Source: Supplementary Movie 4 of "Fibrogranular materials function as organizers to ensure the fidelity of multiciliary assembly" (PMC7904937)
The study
The authors examine fibrogranular materials, electron-dense granule arrays found in multiciliated cells, and test what they do by depleting their component Pcm1 in cultured mouse tracheal epithelial cells and mouse ependymal cells.

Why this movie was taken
It is a live test of multicilia in tracheal cells from 4-week C57BL/6J mice, infected with adenovirus and cultured to day 7. Left: control shRNA (Ad-shCtrl-i). Right: shRNA against Pcm1 (Ad-shPcm-i1). Each virus also expresses GFP-Centrin1. The first frame (green) shows GFP-Centrin1 at the level of the basal bodies; arrowheads mark infected multiciliated cells. The focus was then moved to the cilia, and the following greyscale frames show SiR-tubulin, a live microtubule dye labelling multicilia, in a single plane. Cells without an arrowhead may also be stained. Spinning disk confocal, 15 ms between frames; the first 735 ms are shown, played at 10 frames per second, with a clock printed in ms. Scale bar 5 µm (first frame).

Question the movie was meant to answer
How do the multicilia of infected cells move in each condition, and does their motion differ between the two?

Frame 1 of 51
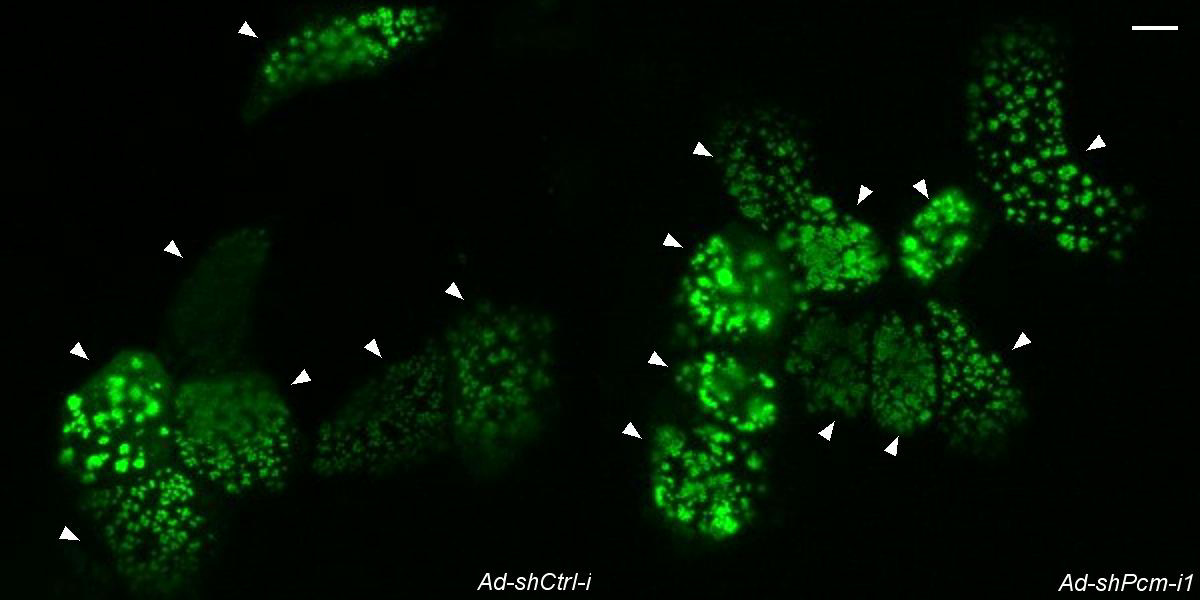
These are multiciliated tracheal cells, each building many basal bodies that dock at the apical surface and template a motile cilium. In a working airway, axonemal dyneins slide the microtubule doublets to bend each cilium, and the cilia of a cell beat together, typically at around 10 Hz or more, to sweep mucus along. A 15 ms interval should therefore sample each beat several times. Pcm1 scaffolds the fibrogranular material, and the experiment asks whether cells depleted of it still make cilia that beat normally.

GFP-Centrin1, a centriole and basal body marker, identifies the infected cells and shows that both populations have amplified centrioles: dozens of puncta fill most marked cells, with or without Pcm1 shRNA. So Pcm1 depletion has not abolished basal body production, though depletion itself is not shown here. Some cells in both conditions carry coarse, bright clumps instead of fine dots, perhaps clustered or immature centrioles, or Centrin1 overexpression. Because the controls show them too, they cannot be assigned to Pcm1 loss. One control cell has only faint, diffuse signal, probably from weak expression or an apical surface outside the focal plane. Cilia are not visible at this level, so their motion remains untested.

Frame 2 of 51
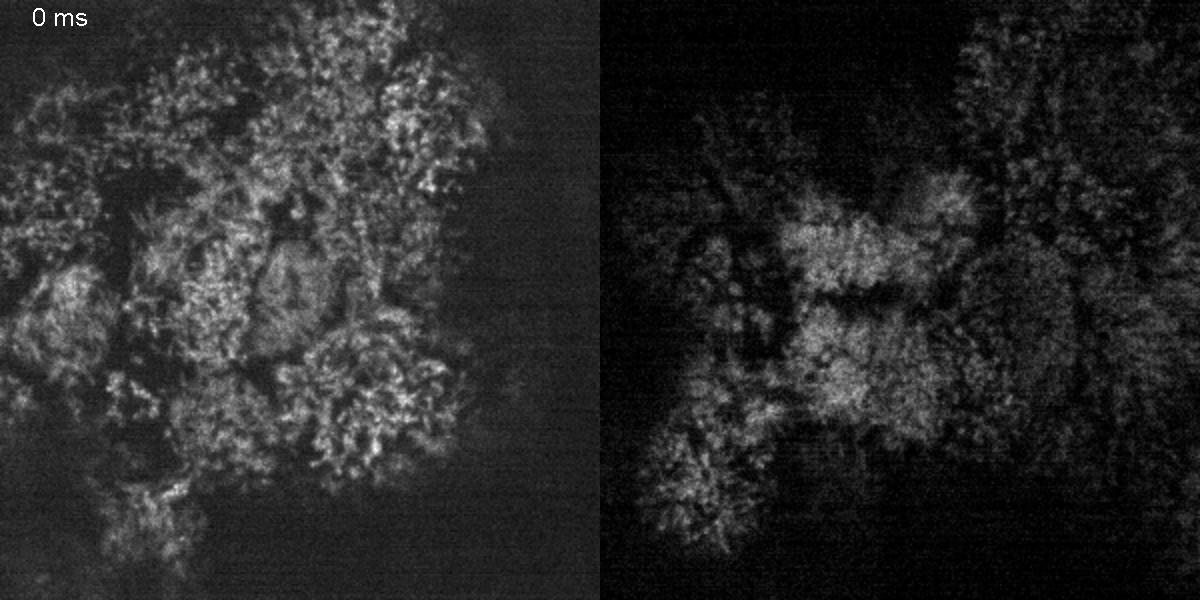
Multiciliated cells in both conditions have extended cilia above their basal bodies. With focus raised, SiR-tubulin, which labels axonemal microtubules, shows dense tufts over many marked cells, including several Pcm1-shRNA cells. Basal bodies in those cells have therefore templated axonemes, so Pcm1 shRNA has not blocked ciliogenesis outright, though residual Pcm1 could contribute. Many unmarked cells are ciliated too and are probably uninfected, so they cannot be used to judge the knockdown.

The faint control cell lies beneath ciliary signal, which favours weak GFP expression or defocus over a lack of cilia. The control cell with coarse Centrin1 clumps has only sparse tubulin signal, perhaps because it is less mature, whereas a similarly clumped Pcm1-shRNA cell bears a full tuft; clumping alone does not predict cilia.

Dots are probably cilia cut across and streaks cilia lying in the plane. This is the 0 ms image, so beating remains untested.

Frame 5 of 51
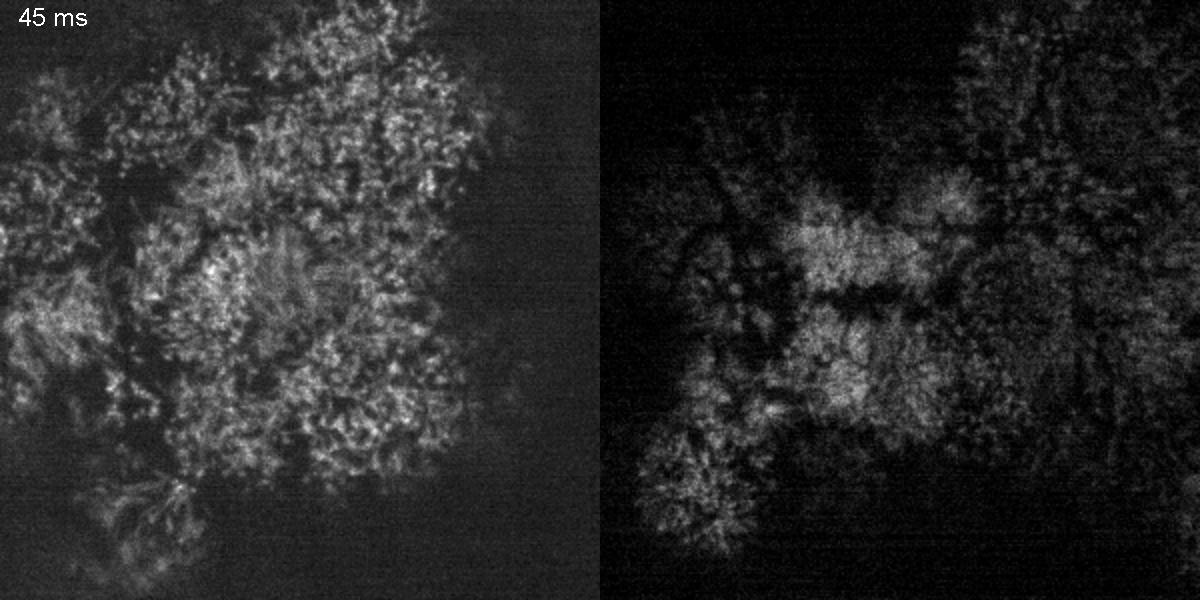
Control cilia are beating. In the large tuft at the lower edge of the control cluster, axonemes seen mostly as dots at 0 ms lie as aligned streaks by 15-30 ms and return largely to dots by 45 ms, as expected if dynein-driven bending swings the shafts into the imaging plane and out again. The isolated cell below opens from a compact tuft into long, splayed filaments, and cilia sweep across a gap in the central group. Neighbouring cells change shape at different moments, so they are not in phase. A small set of coarse spots stays put, perhaps stubby or immotile cilia.

The Pcm1-shRNA tufts keep nearly the same outlines and dot patterns, with only slight shimmer, partly noise in this dimmer signal. These cilia therefore move much less within the plane. Loss of Pcm1 may impair axonemal assembly or delivery of motility components, but this is a guess, and 45 ms is too short to exclude slow beating.

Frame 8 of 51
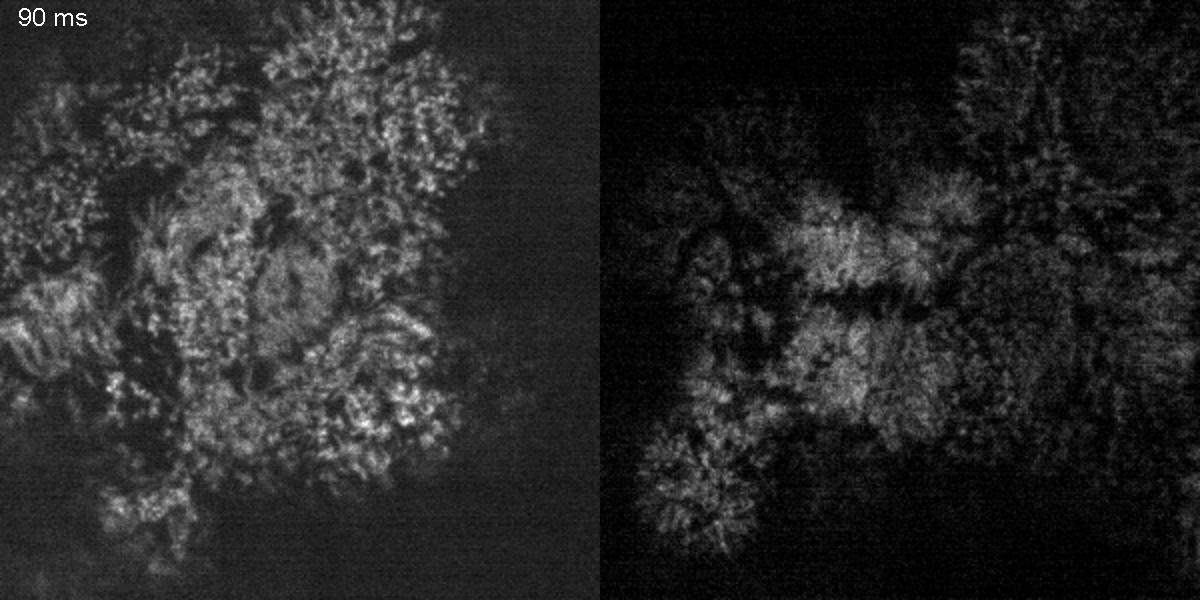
Control cilia have now begun a second swing. The large lower tuft is mostly dots at 45-60 ms, then its axonemes lie down again as aligned, curved streaks by 75-90 ms, about 60 ms after they first did so. That fits roughly 16 Hz, or about half that if power and recovery strokes each bring the shafts into the plane. The isolated cell gathers its splayed cilia into parallel filaments at 60 ms and a compact tuft by 75-90 ms, near its starting form. Neighbours remain out of phase: cilia at the central group's edge sweep outward while the central tuft changes from streaked to rounded and finely textured. The coarse spots still stay put.

The bright, marked Pcm1-shRNA tufts hold the same pattern of dots and filaments; their apparent fanning is only a brightness flicker between alternate images, so dynein-driven bending is not detectable in them. At the far edge of the same field, however, an unmarked cell's cilia start to swing inward as a bundle by 90 ms, so cilia here can move, though more slowly than in the controls.

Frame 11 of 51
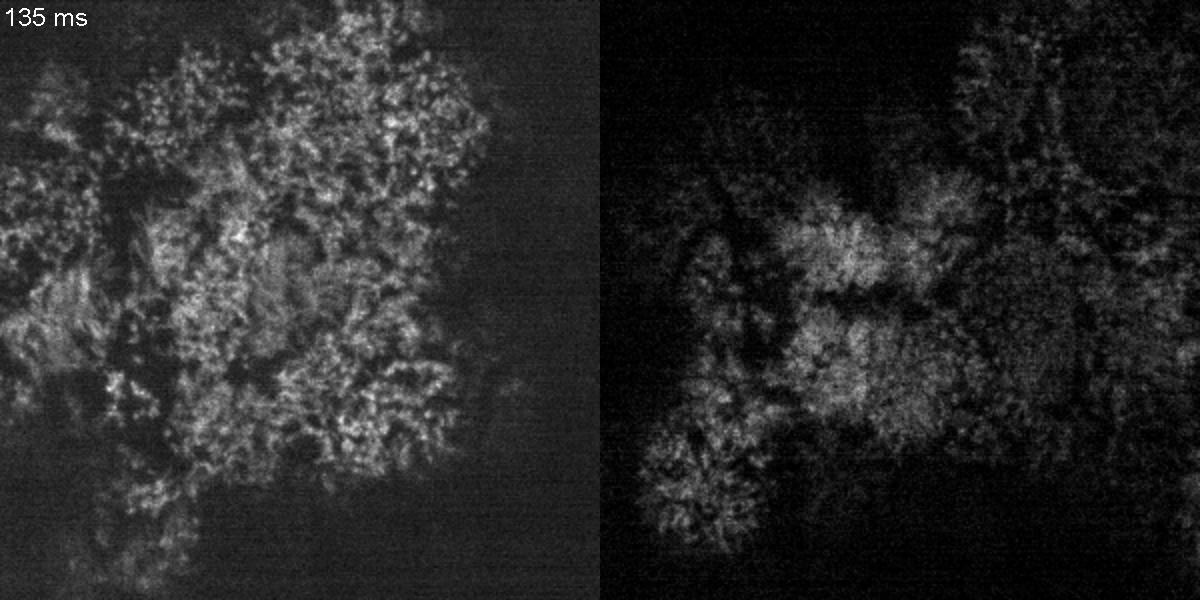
Control cilia keep cycling. In the large lower tuft, the curved, in-plane axonemes of 90 ms shorten and break up into dots by 120 ms, as the shafts swing back across the plane. A bright arc at its edge by 135 ms may mark the next swing. The isolated cell stays compact through 105 ms, then reopens toward its free side at 120-135 ms, roughly 100 ms after its first opening. That suggests about 10 Hz, favouring the lower of my two estimates for the large tuft, with its shafts probably crossing the plane twice per beat. The central tuft loses its rounded outline as its cilia draw out into long, fine streaks, still out of phase with its neighbours. The coarse spots remain fixed.

The bright, marked Pcm1-shRNA tufts hold their patterns and the gaps between them through more than one control beat, so reduced bending amplitude looks more likely than a missed phase, although very slow beating is still possible. That is what the unmarked cell at the far edge shows: its ciliary bundle completes an inward swing by about 120-135 ms, several times slower than a control stroke.

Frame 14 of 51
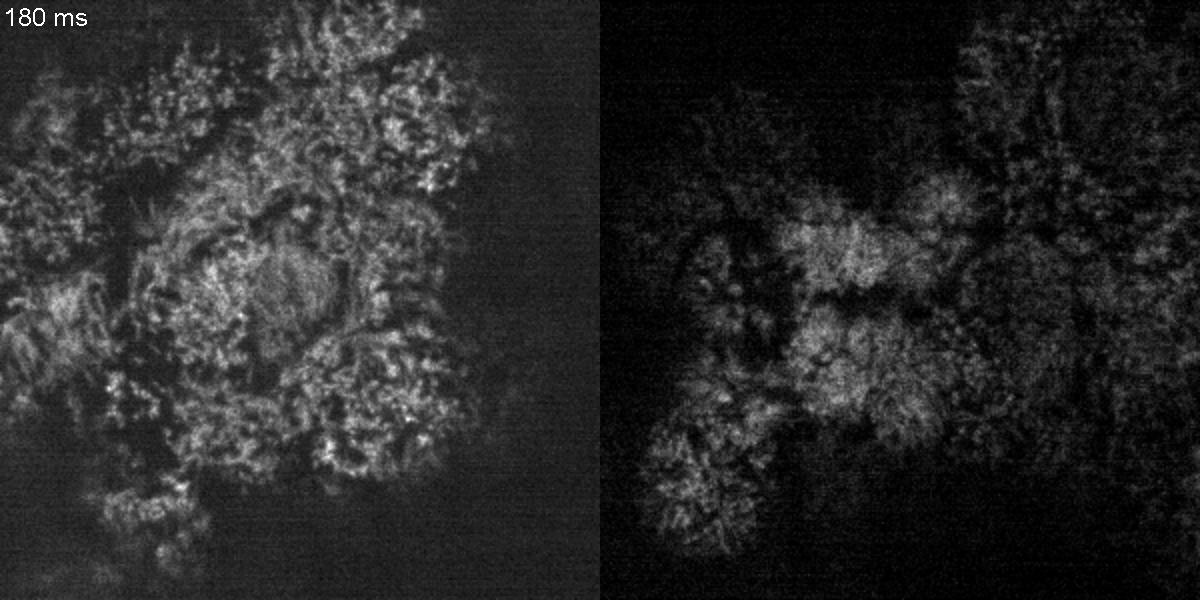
Control cilia are repeating their beat, which firms up the frequency. The isolated cell's cilia splay at 150 ms, gather into parallel filaments at 165 ms and fold into a compact tuft by 180 ms. They passed through the parallel stage at 60 ms, so one cycle takes about 105 ms, or 9-10 Hz. The central tuft returns to the rounded, finely textured form it had at 75-90 ms, while its neighbours' cilia sweep around and outward as long filaments, opening a crescent gap. Every control cell changes about twice as much as usual between 165 and 180 ms, as if one image were missing, so the suddenness of this sweep is not evidence of a fast stroke. Each cell probably runs a stable dynein-driven cycle, with neighbours still out of phase. In the large lower tuft, the arc at 135 ms breaks up by 150 ms without the whole tuft lying down, so it is weak evidence for a swing.

Most marked Pcm1-shRNA tufts stay fixed. One cell of the lower bright pair slowly rearranges its filaments, consistent with weak bending, but no repeating cycle is clear. The unmarked edge cell holds its cilia at the inward end of their swing.

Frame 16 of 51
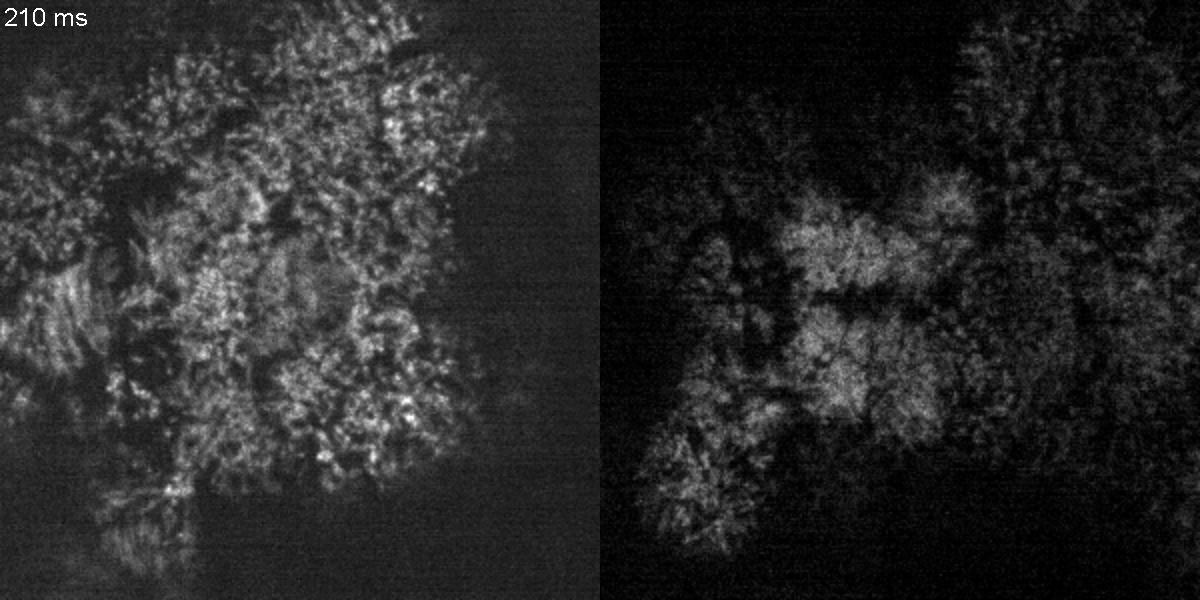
Control cilia begin another beat with little change in timing. The isolated cell's compact tuft reopens at 195 ms and spreads into long, nearly parallel filaments by 210 ms, about 75-90 ms by the clock after its previous opening, or 90-105 ms if an image is missing just before 180 ms. Its tuft as a whole still repeats about every 105-110 ms, near 9-10 Hz, so a steady dynein-driven rhythm remains the best reading. The central tuft keeps its rounded form at 195 ms, then loses its clear edge by 210 ms as cilia of the neighbours around it shorten from swept filaments into dots and the crescent gap narrows. At the cluster's outer edge, another cell's axonemes line up in parallel bands. The large lower tuft stays mostly dotted, shifting its pattern without lying down, so its cycle is less regular or partly hidden in this plane.

The bright, marked Pcm1-shRNA tufts keep their patterns and gaps through about two control beats. At the far edge, the unmarked cell's ciliary bundle starts to swing back outward.

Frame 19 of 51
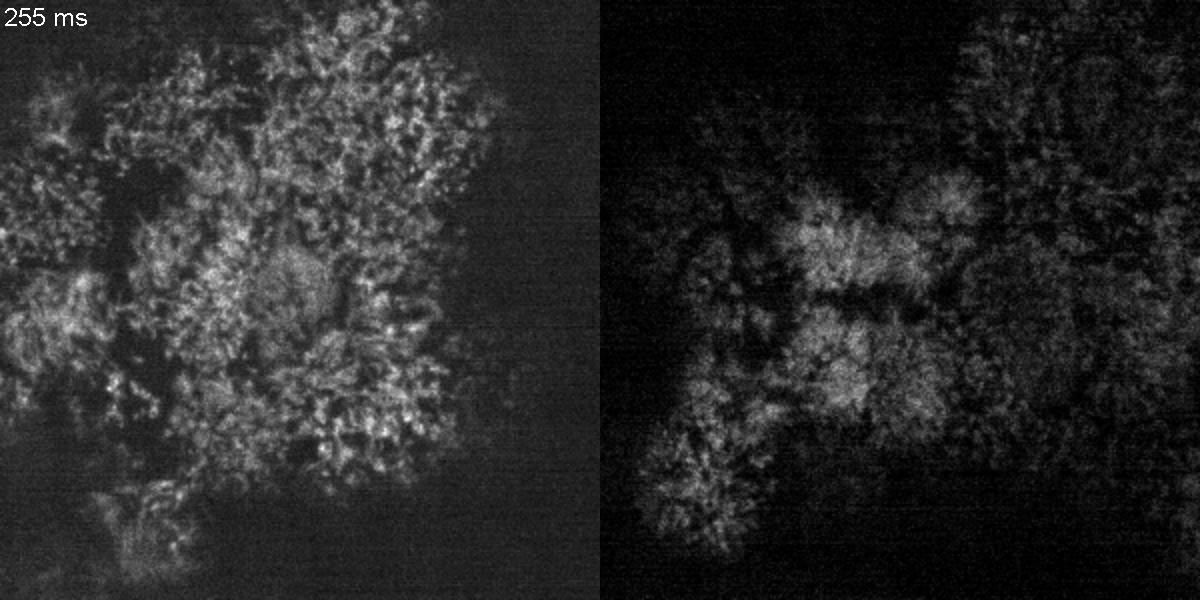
Control cilia complete more of their cycle, each cell on its own schedule. The isolated cell's spread cilia arch around a hollow at 225-240 ms and straighten into a curtain of nearly parallel filaments by 255 ms, the order it followed at 150-165 ms. The central tuft is split by a cleft at 225 ms, then closes into a rounded, finely textured form by 255 ms, about 60-75 ms after it last had it. Its pattern repeats about every 80 ms, so it beats faster than the isolated cell, near 12-13 Hz. A neighbour beside the open gap gathers into a rounded tuft at 225-240 ms and loosens by 255 ms, while the outer cell's parallel bands break up. The large lower tuft shows some short in-plane streaks by 255 ms, but no full sweep. The coarse spots stay fixed.

The bright, marked Pcm1-shRNA tufts keep their patterns. Their brightness alternates from one image to the next in all of them together, which is an imaging flicker and not fast bending. At the far edge, the unmarked cell's ciliary bundle swings outward, reaching much of its range by 255 ms.

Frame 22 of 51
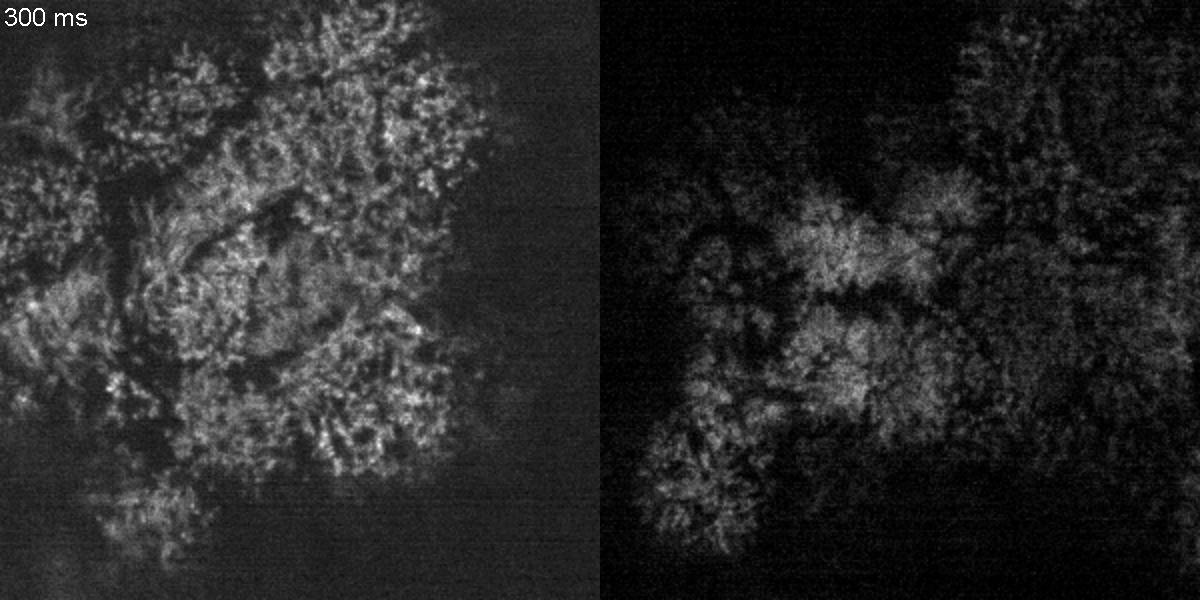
Control cilia enter another beat, and the neighbours' sweep recurs. At 255-270 ms the cells bordering the central group show mainly short, textured cilia; by 285-300 ms their axonemes lie in the plane as long, curved, aligned filaments, and a crescent gap opens between them and the central group. A similar gap had opened by about 180 ms, so this beat took roughly 105-120 ms, or 8-10 Hz. The parallel alignment suggests that cilia within this patch bend together, although adjacent cells do not match them: the central tuft is finely streaked at 270 ms, then loosens as they sweep.

The isolated cell draws its parallel filaments into a compact tuft at 270-285 ms, roughly 90-105 ms after it was last compact, and starts to loosen at 300 ms. The same sequence of hollow, curtain and compact tuft has now run three times, so its beat is regular in form as well as period. The coarse spots remain fixed.

The bright, marked Pcm1-shRNA tufts keep their patterns and gaps across nearly three control beats, which strengthens the case for reduced bending amplitude. The unmarked edge cell's cilia rest at the outward end of their slow swing.

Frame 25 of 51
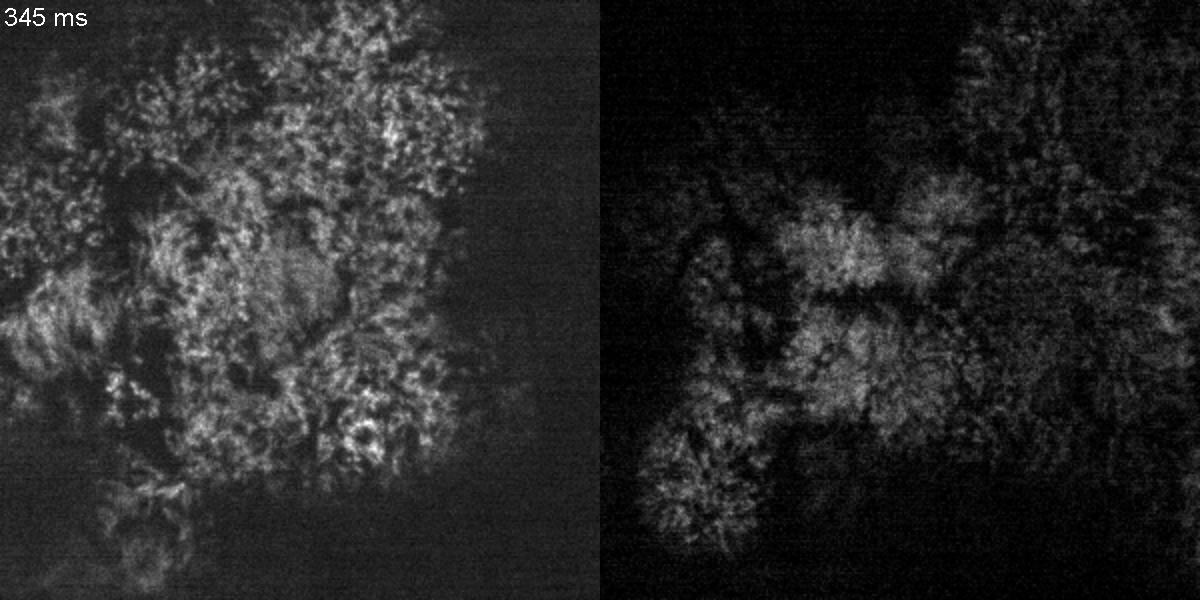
Control cilia finish the sweep that began at about 285 ms and move into the next phase. In the cells bordering the central group, the long, curved axonemes shorten and lose their alignment, and the crescent gap narrows at 315 ms and is mostly closed by 345 ms, probably as the shafts swing back out of the plane. The central tuft is cleft at 300-315 ms and rounded again by 345 ms. It showed the same order at 225-255 ms, so these forms mark phases of its roughly 80 ms beat. The outer-edge cell's axonemes form parallel bands again at 330-345 ms, roughly 120 ms after 210 ms; over the record so far its pattern repeats about every 105-110 ms, close to the isolated cell's rhythm. The isolated cell's spread cilia open around a hollow; a filament bundle bridging it to the cluster at 330 ms is gone by 345 ms.

The bright, marked Pcm1-shRNA tufts keep their patterns, and the unmarked edge cell's cilia stay at the outward end of their slow swing.

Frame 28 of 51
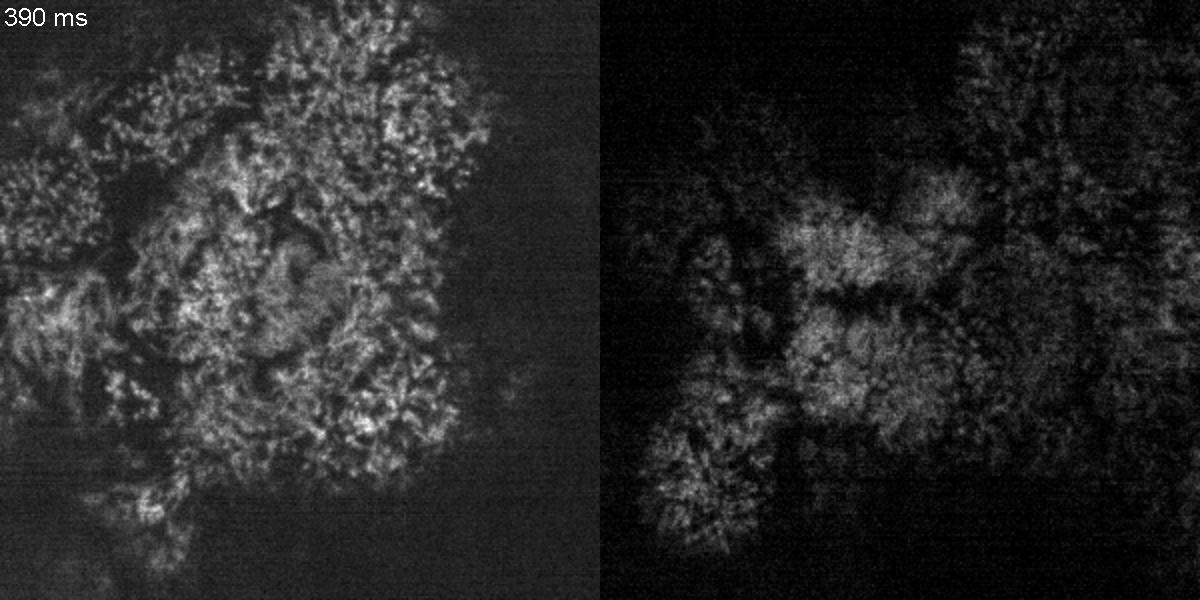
Control cilia pass through another beat phase, and the central tuft keeps the fastest rhythm. It stays rounded through 375 ms, then is notched by a cleft at 390 ms; clefts appeared at 225 and 300-315 ms, so it repeats every 75-90 ms, or about 11-13 Hz. The neighbour beside the open gap gathers its cilia into a rounded tuft at 360-375 ms. By 390 ms they are drawn out as curved filaments along the gap, probably starting the next sweep about 90-105 ms after the last. The outer-edge cell's parallel bands loosen into splayed filaments.

The isolated cell straightens its cilia from the hollow of 330-345 ms into a parallel curtain at 360 ms and folds them into a compact tuft by 390 ms, about 105-120 ms after its last. It followed the same order at 225-285 ms, so its dynein-driven waveform is closely repeated from beat to beat. The coarse spots stay fixed.

The bright, marked Pcm1-shRNA tufts keep their patterns and gaps. The unmarked edge cell's cilia remain swung outward, already a whole control beat in one position.

